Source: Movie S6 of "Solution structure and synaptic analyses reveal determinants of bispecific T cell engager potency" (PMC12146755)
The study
Bispecific T cell engagers (TcEs) are antibody-derived molecules that bind CD3ε on T cells and a tumour antigen, here Her2, on cancer cells. The authors compare four IgG1-based TcEs, Formats A to D, designed with increasing spacing between the two binding sites, using structural analysis, model membranes and cell assays.

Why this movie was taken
It is part of the cytotoxicity assays. Human MCF-7 breast cancer cells, which carry few Her2 molecules (about 20,000 per cell), are cocultured with primary, activated human CD8+ T cells at 5 T cells per cancer cell, with or without 50 pM TcE. Columns: Format A, B, C, D and Ctrl (apparently no TcE). Rows: merge (top), Annexin V (cyan, middle; fluorescent marker used to follow cell death), CFSE (magenta, bottom; dye labelling the cancer cells). No separate T cell label is mentioned. The printed clock runs from 0.0 to 11.5 h over 24 frames, so about 0.5 h apart. Scale bar 500 µm.

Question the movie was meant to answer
How do the Annexin V and CFSE signals behave over time in each condition, and do the conditions differ?

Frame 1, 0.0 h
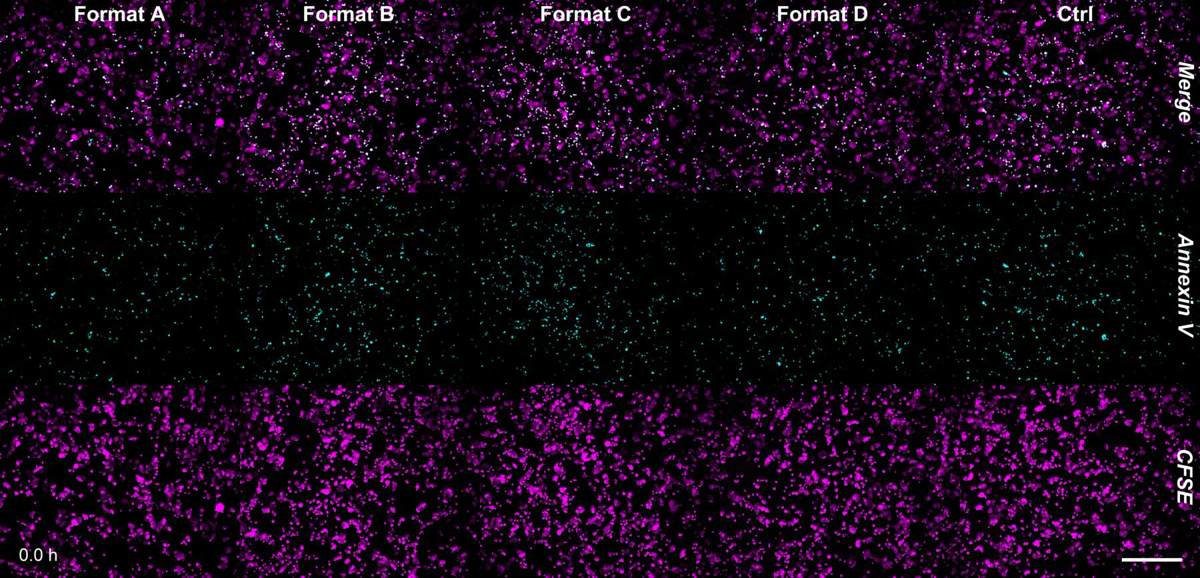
Each well holds Her2-low MCF-7 cancer cells and activated CD8+ T cells, which have no reported label of their own. A TcE should bridge CD3ε to Her2, replacing peptide-MHC recognition by the T cell receptor. In other work with a CD3 bispecific, a tight contact triggers the T cell by excluding the phosphatase CD45 (PMC5357723); a triggered CD8+ T cell then releases perforin and granzymes onto its target. A dying target exposes phosphatidylserine, which binds Annexin V, and it loses CFSE-tagged protein once its membrane leaks. The experiment asks whether the spacing between the binding sites changes this killing when few Her2 molecules are available.

At 0.0 h the cancer cells are abundant and retain CFSE in all five conditions, as single cells and small clusters. Some cells are already Annexin V-positive, including in Ctrl, so this scattered signal cannot be credited to TcE action. It probably marks cells damaged during harvesting and mixing. Over 90% of the Annexin V signal lies on CFSE, in small compact spots, so it comes mostly from shrunken cancer cells or their fragments, with little from T cells. Formats B and C and Ctrl start with more Annexin V spots than A and D, partly perhaps through uneven illumination or seeding, so each condition must be judged against its own baseline.

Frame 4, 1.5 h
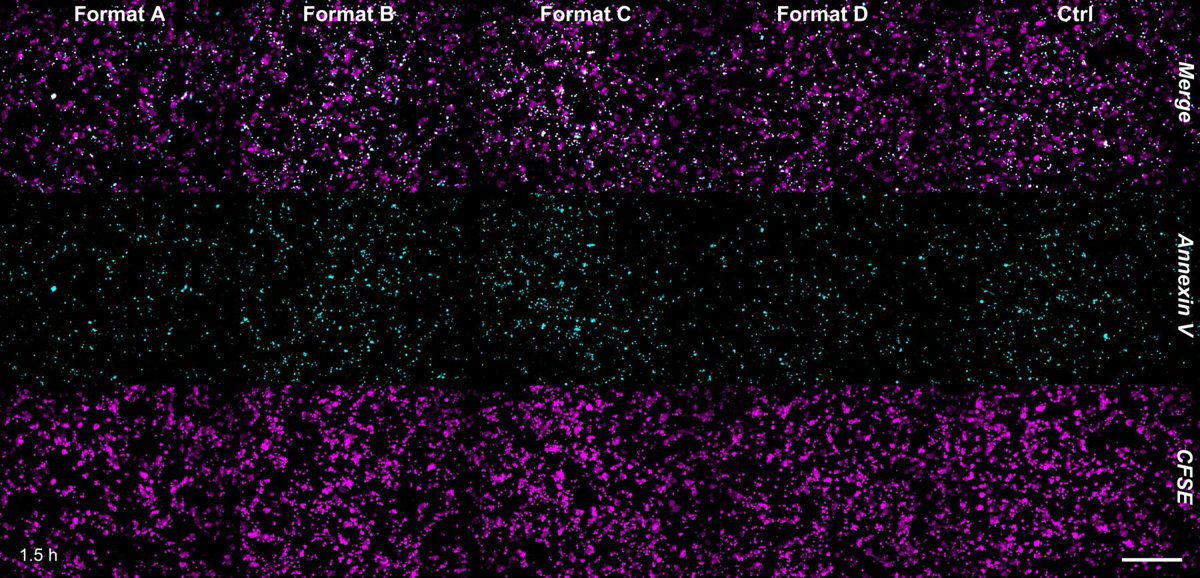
Some cells are entering early death in every well, while the cancer cell population as a whole stays intact. Annexin V spots become brighter and more numerous from the first hour. Relative to its own start, the Annexin V-covered area rises by about 70 to 90% with Formats A, B and C, and by about 45% with Format D and in Ctrl. Ctrl's gain is about as large as Format A's in absolute terms, so much of this first rise is background death or slow Annexin V binding, and TcE-directed killing is only beginning to separate from it. In Format A, one small spot grows into a large patch that overlaps CFSE, so a dying cancer cell or small cluster is likely.

Activated CD8+ T cells already carry cytotoxic granules, so killing within this time is plausible once TcEs bridge them to Her2. CFSE remains broadly unchanged in every condition, which fits phosphatidylserine exposure preceding membrane leakage. The unequal baselines still prevent ranking A, B and C, and Format D's weak response could be either a delay or no response.

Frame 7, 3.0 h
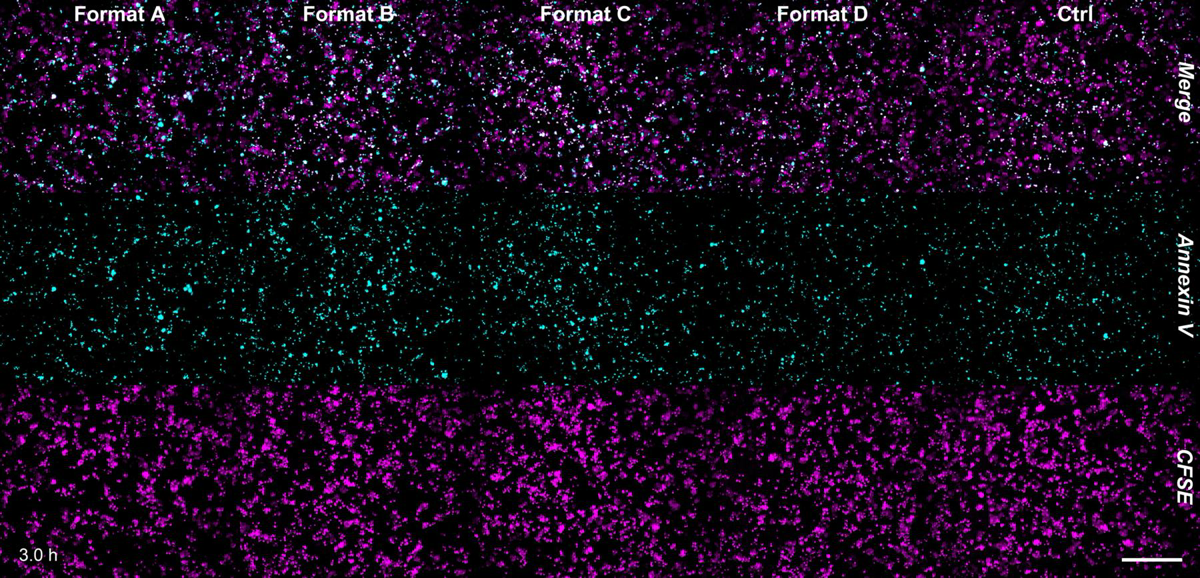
TcE-directed killing is now separating from background death with Formats A, B and C. Annexin V-positive cells there become more numerous and brighter, with the largest half-hour step from 2.5 to 3.0 h. Format D responds too, more weakly, gaining most of its signal in the same step. Relative to the start, the Annexin V-covered area is now about 4.4-fold with Format A, 3.0-fold with B, 2.7-fold with C and 2.4-fold with D, against 1.7-fold in Ctrl. Ctrl still rises slowly, so background death continues, but it cannot explain the steeper rise in A, B and C.

The largest patches in A, B and C reach roughly 60 to 70 µm, larger than one MCF-7 cell, so neighbouring cells are probably dying together where T cells gather, although bright signal may exaggerate their size. Small Annexin V spots with little CFSE also appear in every well, most often in A. They could be cancer cells that have leaked the dye, dying T cells, or live T cells, because T cell receptor stimulation can expose phosphatidylserine on CD8+ T cells without apoptosis (PMC8599986). Most cancer cells still retain CFSE in every well, so widespread membrane leakage has not occurred.

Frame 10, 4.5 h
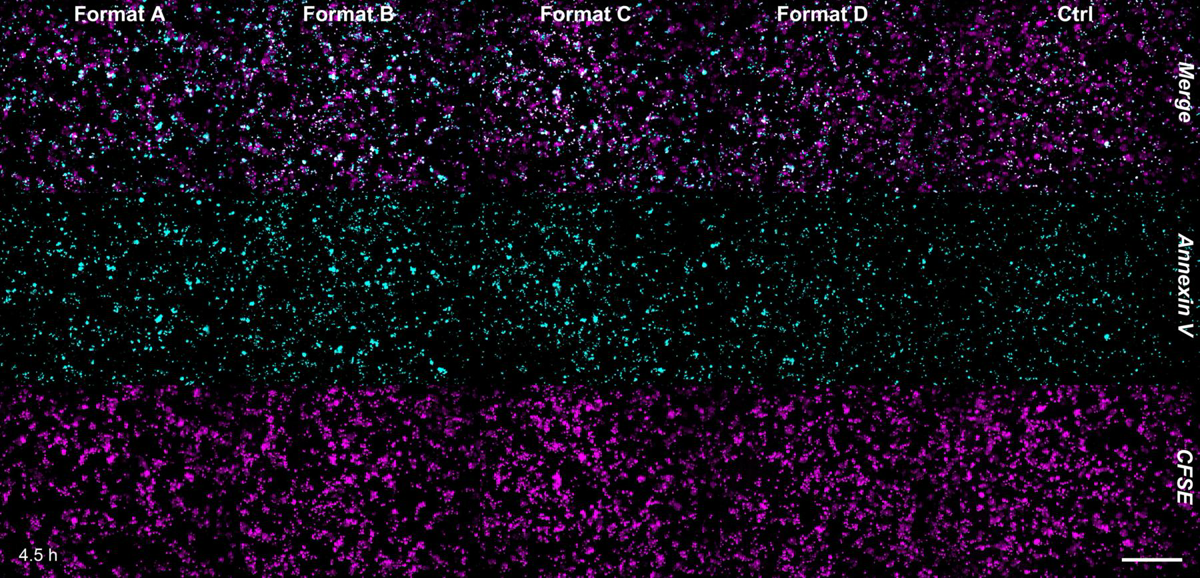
TcE-directed killing keeps building, and all four formats now add Annexin V-covered area at a similar pace, about 1.5% of the field each since 3.0 h, three to four times the gain in Ctrl. Format D has therefore clearly joined in, though mainly as small spots; Formats A, B and C add more large patches. This supports a delayed or weaker response to D over none.

The gradual rise suggests that T cells find and engage targets at different times. Individual T cells may also kill repeatedly, but without a T cell label this cannot be seen. Dead cells stay Annexin V-positive, so the signal partly records accumulated deaths.

CFSE-covered area has slipped by roughly a tenth with A, B and C and by about 6% with D, but not in Ctrl. Bleaching or focus would probably affect Ctrl too, so this is probably the first shrinkage, detachment or dye leakage of cancer cells. Most cancer cells still retain CFSE. The stronger cumulative response to A than to D fits shorter spacing giving tighter, more productive contacts, but CD45 exclusion is not measured here.

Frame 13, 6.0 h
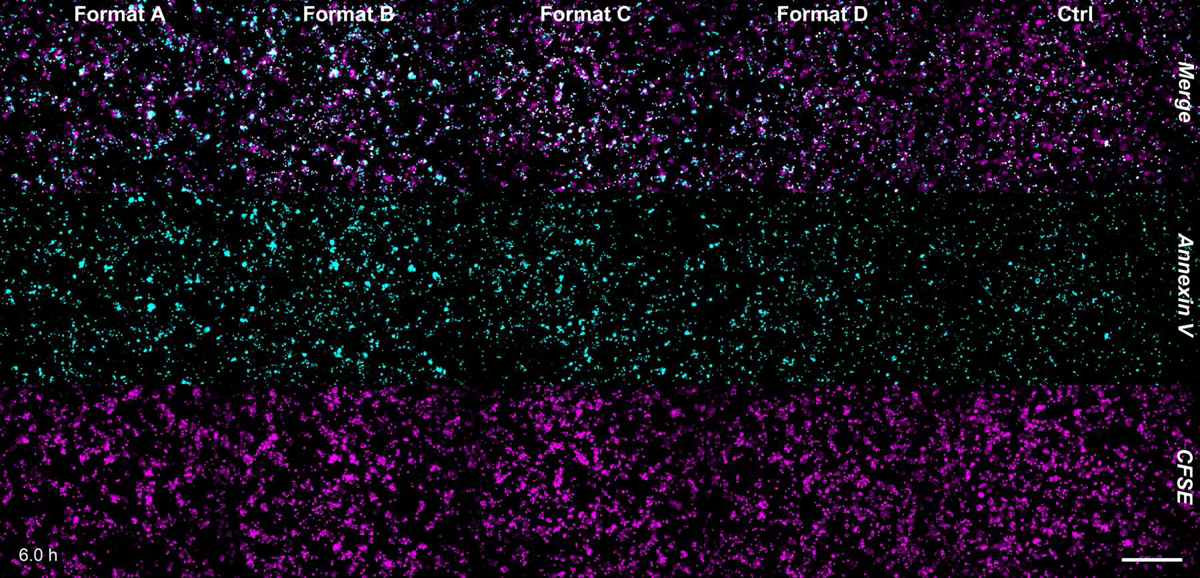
TcE-directed killing continues but slows, and dying cells increasingly sit in compact clumps. This is clearest with Format B, where the Annexin V patches enlarge and brighten through 6.0 h and the largest reach about 85 µm. Format A adds fewer. Formats C and D gain only slightly more than Ctrl, which itself keeps rising slowly, so new TcE-dependent death is now clear only in A and B.

Several large patches in A and B shift position and become more compact, and most overlap CFSE in the merge, so they probably contain dying cancer cells that still hold dye. T cells may be gathering around targets and pulling neighbours together, helped by TcE bridges and adhesion molecules, but passive clumping of dead cells could look the same.

CFSE-covered area slips a little further with B and C and holds in A, D and Ctrl. A slow loss of labelled cancer cells or of their dye therefore continues where TcEs act, but phosphatidylserine exposure is still running ahead of it.

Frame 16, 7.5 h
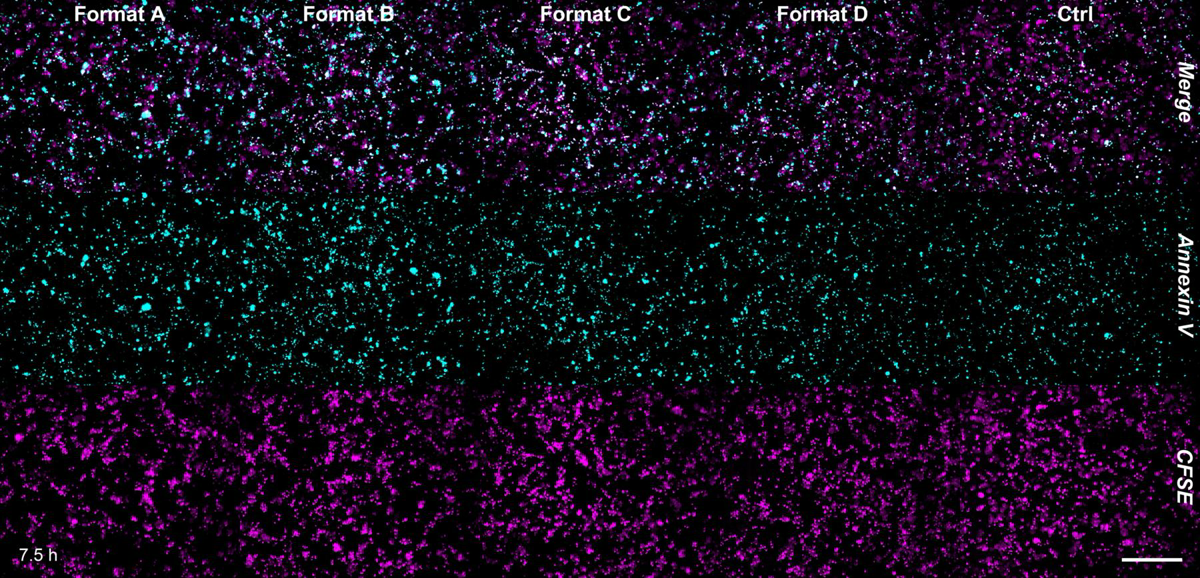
TcE-directed killing is now adding dying cells slowly, mostly with Format B, with much of the change being rearrangement of cells that are already Annexin V-positive. One large Format A clump, about 80 µm across, persists and becomes slightly larger, while some large Format B patches shift or break up as others form nearby. Clumping is therefore partly reversible, probably because moving T cells tug on loosely attached dying cells, though fragmentation could do the same. Format C changes little, Format D gains a few bright patches, and Ctrl is nearly flat in this interval.

The slower rise could mean that the most accessible targets have already been hit, or that bright overlapping patches hide new deaths. CFSE drops in every well between 6.5 and 7.0 h, including Ctrl, and Annexin V pauses with it, so part of this change is probably focus or illumination. Beyond that shared step, CFSE-covered area has fallen to about four fifths of its start with A, B and C and less with D, while Ctrl stays within about 5%. Many cancer cells still retain dye, so bulk membrane leakage remains limited.

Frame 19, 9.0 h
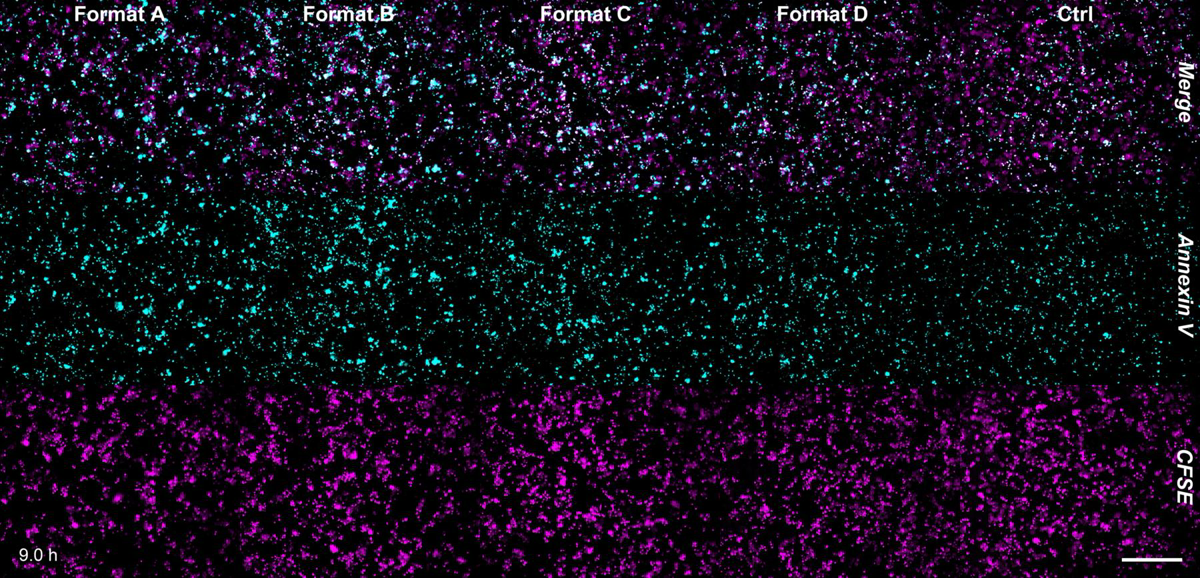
Cell death still accumulates gradually, but little of it now exceeds background: from 7.5 to 9.0 h Ctrl gains about as much Annexin V as Formats A, C and D, and only Format B adds slightly more. The lead of the TcE wells over Ctrl was built earlier and persists. Format A is largely redistributing cells that are already positive. Its large clump, compact at 7.5 h, shrinks and becomes lobed by 8.5 h. In Format B, one patch swells through 8.5 h and then loosens, and another splits. Dying cells are therefore held together only loosely. Motile T cells could be pulling them apart, or apoptotic cells could be fragmenting and detaching; without a T cell label these cannot be separated.

Format C gains some larger patches and Format D a few, which may be gathering of dying cells as much as new killing.

CFSE holds steady over this interval, at about four fifths of its starting area with A, B and C and nine tenths with D, whereas Ctrl keeps essentially all of it. This favours real loss or shrinkage of cancer cells, or dye leakage, over bleaching, although many cells still retain CFSE.

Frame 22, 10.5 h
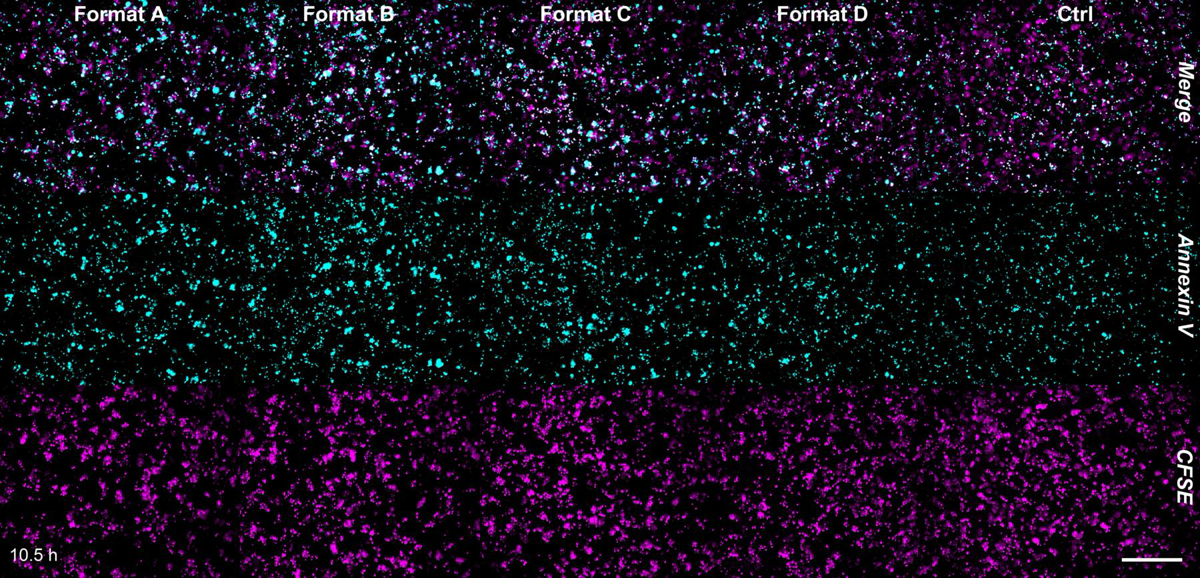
Death continues slowly, and Format C is the one well that clearly gains more than Ctrl in this interval. Annexin V patches in one part of the Format C well enlarge and brighten from 9.5 h and remain through 10.5 h, most overlapping CFSE, so they probably contain dying cancer cells that still hold dye. This is a modest late addition to the rise Format C already showed in the first hours, and local gathering of cells already positive could account for part of it.

In Format B, several irregular patches round up into compact, bright clumps by 10.5 h, while others keep their shape. Dying cells probably shrink and are drawn together, perhaps by attached T cells, so part of the brightening reflects packing, not new deaths. Formats A, B and D gain only slightly more than Ctrl, whose background death also keeps creeping up, so the earlier difference from Ctrl persists without widening much.

CFSE changes little, with a slight further loss at most in A and B. The accumulated loss relative to Ctrl remains in all four TcE wells, about a fifth in A, B and C, but most remaining cancer cells still hold dye, so most dying cells have probably not leaked fully.

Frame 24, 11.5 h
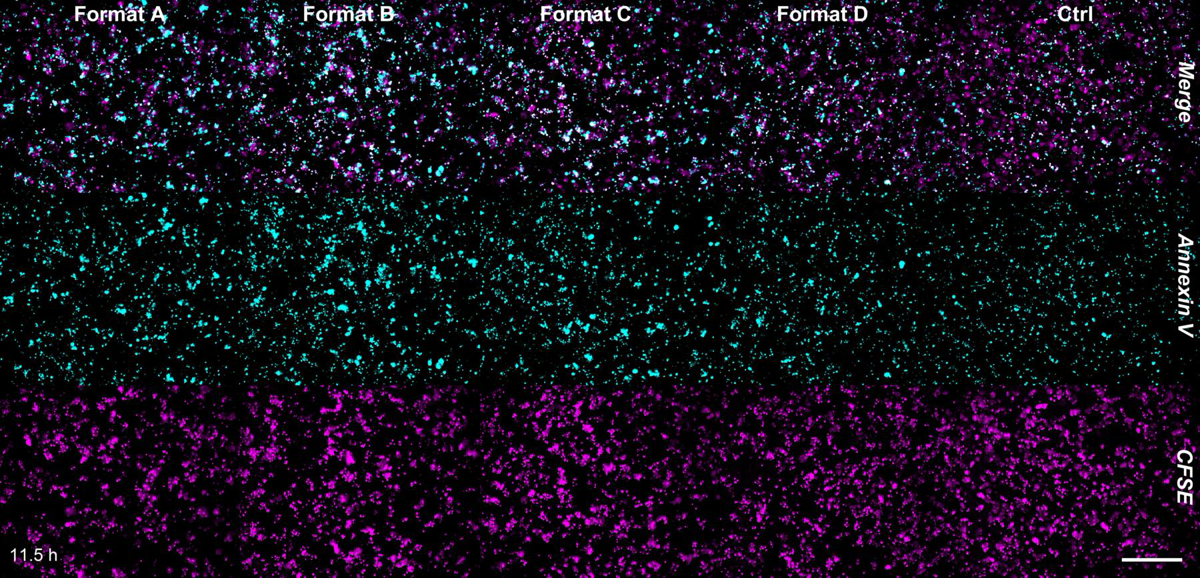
Few clearly new dying cells appear in this last hour, except for a small further gain with Format B, and existing ones mostly rearrange. In Format B, several clumps that were compact at 10.5 h loosen into irregular groups by 11.5 h, while another enlarges and a paired clump keeps its place. This supports the reading that part of the 10.5 h brightening was temporary packing. Moving T cells probably keep tugging on dying cells, though fragmentation could contribute. Format C keeps its bright patches, some now spread or merged. Formats A, C and D gain no more than Ctrl.

Over the whole movie, the Annexin V-covered area rises by about 11% of the field with Format B, 9% with A, 8% with C, 6.5% with D and 4% in Ctrl. Most of the excess over Ctrl arose before 6.0 h, with D slower and weakest. This fits shorter spacing giving more productive contacts when Her2 is scarce, but unequal baselines and variation within each field leave the order of A, B and C open. CFSE-covered area falls by about a fifth to a quarter with A, B and C and a tenth with D, but not in Ctrl, so cancer cells are probably being lost, shrinking or leaking dye. Many still hold CFSE at 11.5 h, so leakage remains incomplete.

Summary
TcEs redirect activated CD8+ T cells by bridging CD3ε to Her2. In other work a tight bridge excludes CD45 and triggers the T cell (PMC5357723); dying targets then expose phosphatidylserine, which binds Annexin V, and later leak CFSE-labelled protein. At 0.0 h every well held abundant CFSE-labelled MCF-7 cells and some Annexin V-positive cells, unequally between wells and nearly all CFSE-positive. Annexin V first rose in every well, including Ctrl. TcE-directed death stood apart by 3.0 h with Formats A, B and C, with its largest step at 2.5 to 3.0 h, when Format D also began a weaker rise. From 3.0 to 4.5 h all four formats gained at a similar rate. Most of the excess over Ctrl was in place by 6.0 h. Afterwards Format B kept a small lead, Format C gained modestly after 9.0 h, and positive cells gathered, loosened and split, while background death in Ctrl crept up. CFSE-covered area fell by about a fifth to a quarter with A, B and C and a tenth with D, but not in Ctrl. Many cells still held dye, so phosphatidylserine exposure ran ahead of bulk dye loss.

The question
Both signals separate the TcE wells from Ctrl. Compare 0.0 with 6.0 h for Annexin V: covered area rises from 1.3 to 8.4% (A), 2.7 to 11.1% (B), 2.5 to 8.9% (C) and 1.7 to 6.5% (D), against 2.6 to 5.3% in Ctrl, which is therefore not flat. Formats A, B and C reach half of their rise at about 3 h, D at about 4 h, and D gains least. CFSE gives the same grouping: compare 0.0 with 11.5 h. Remaining labelled cells dim slightly in every well including Ctrl, but labelled area is lost only with TcEs. The grouping fits longer spacing in D weakening killing when Her2 is scarce. The order of A, B and C stays open because baselines differ and halves of the same field vary as much as these wells. In the companion movie with BT474 cells, Format D is again slower at first, and bright CFSE falls further than here in all four TcE wells while Ctrl keeps it. One field per condition and no T cell label limit the ranking, and the movie does not test the contact mechanism.

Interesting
1. Dying cells form clumps that later loosen or split, clearest with Format B from 9.0 to 11.5 h. T cells may gather and tug on targets, or dead cells may stick passively. The rearrangement is fairly certain, its cause is not. Label T cells and block LFA-1 or actin.

2. Annexin V spots with little CFSE, rare at 0.0 h, appear in every well by 3.0 h and make up about a quarter to two fifths of spots by 11.5 h, including in Ctrl. They are typically smaller than the CFSE-positive ones. They could be dying T cells, leaked cancer cells or fragments, or live T cells, because T cell receptor stimulation exposes phosphatidylserine on CD8+ T cells without apoptosis (PMC8599986). Their appearance is clear, their identity is not. A T cell label with a membrane-impermeant DNA dye would separate these.

3. Many cells keep CFSE at 11.5 h, and only about a third to two fifths of the remaining CFSE area is Annexin V-positive with A, B and C. Dying cells may leak late: MCF-7 does not express caspase-3 (PMC2376174), which could slow dismantling. Other cells may escape through low Her2 or lack of T cell contact. Retention is clear, the explanation is a guess. Restore caspase-3, sort cells by Her2 level and image longer.

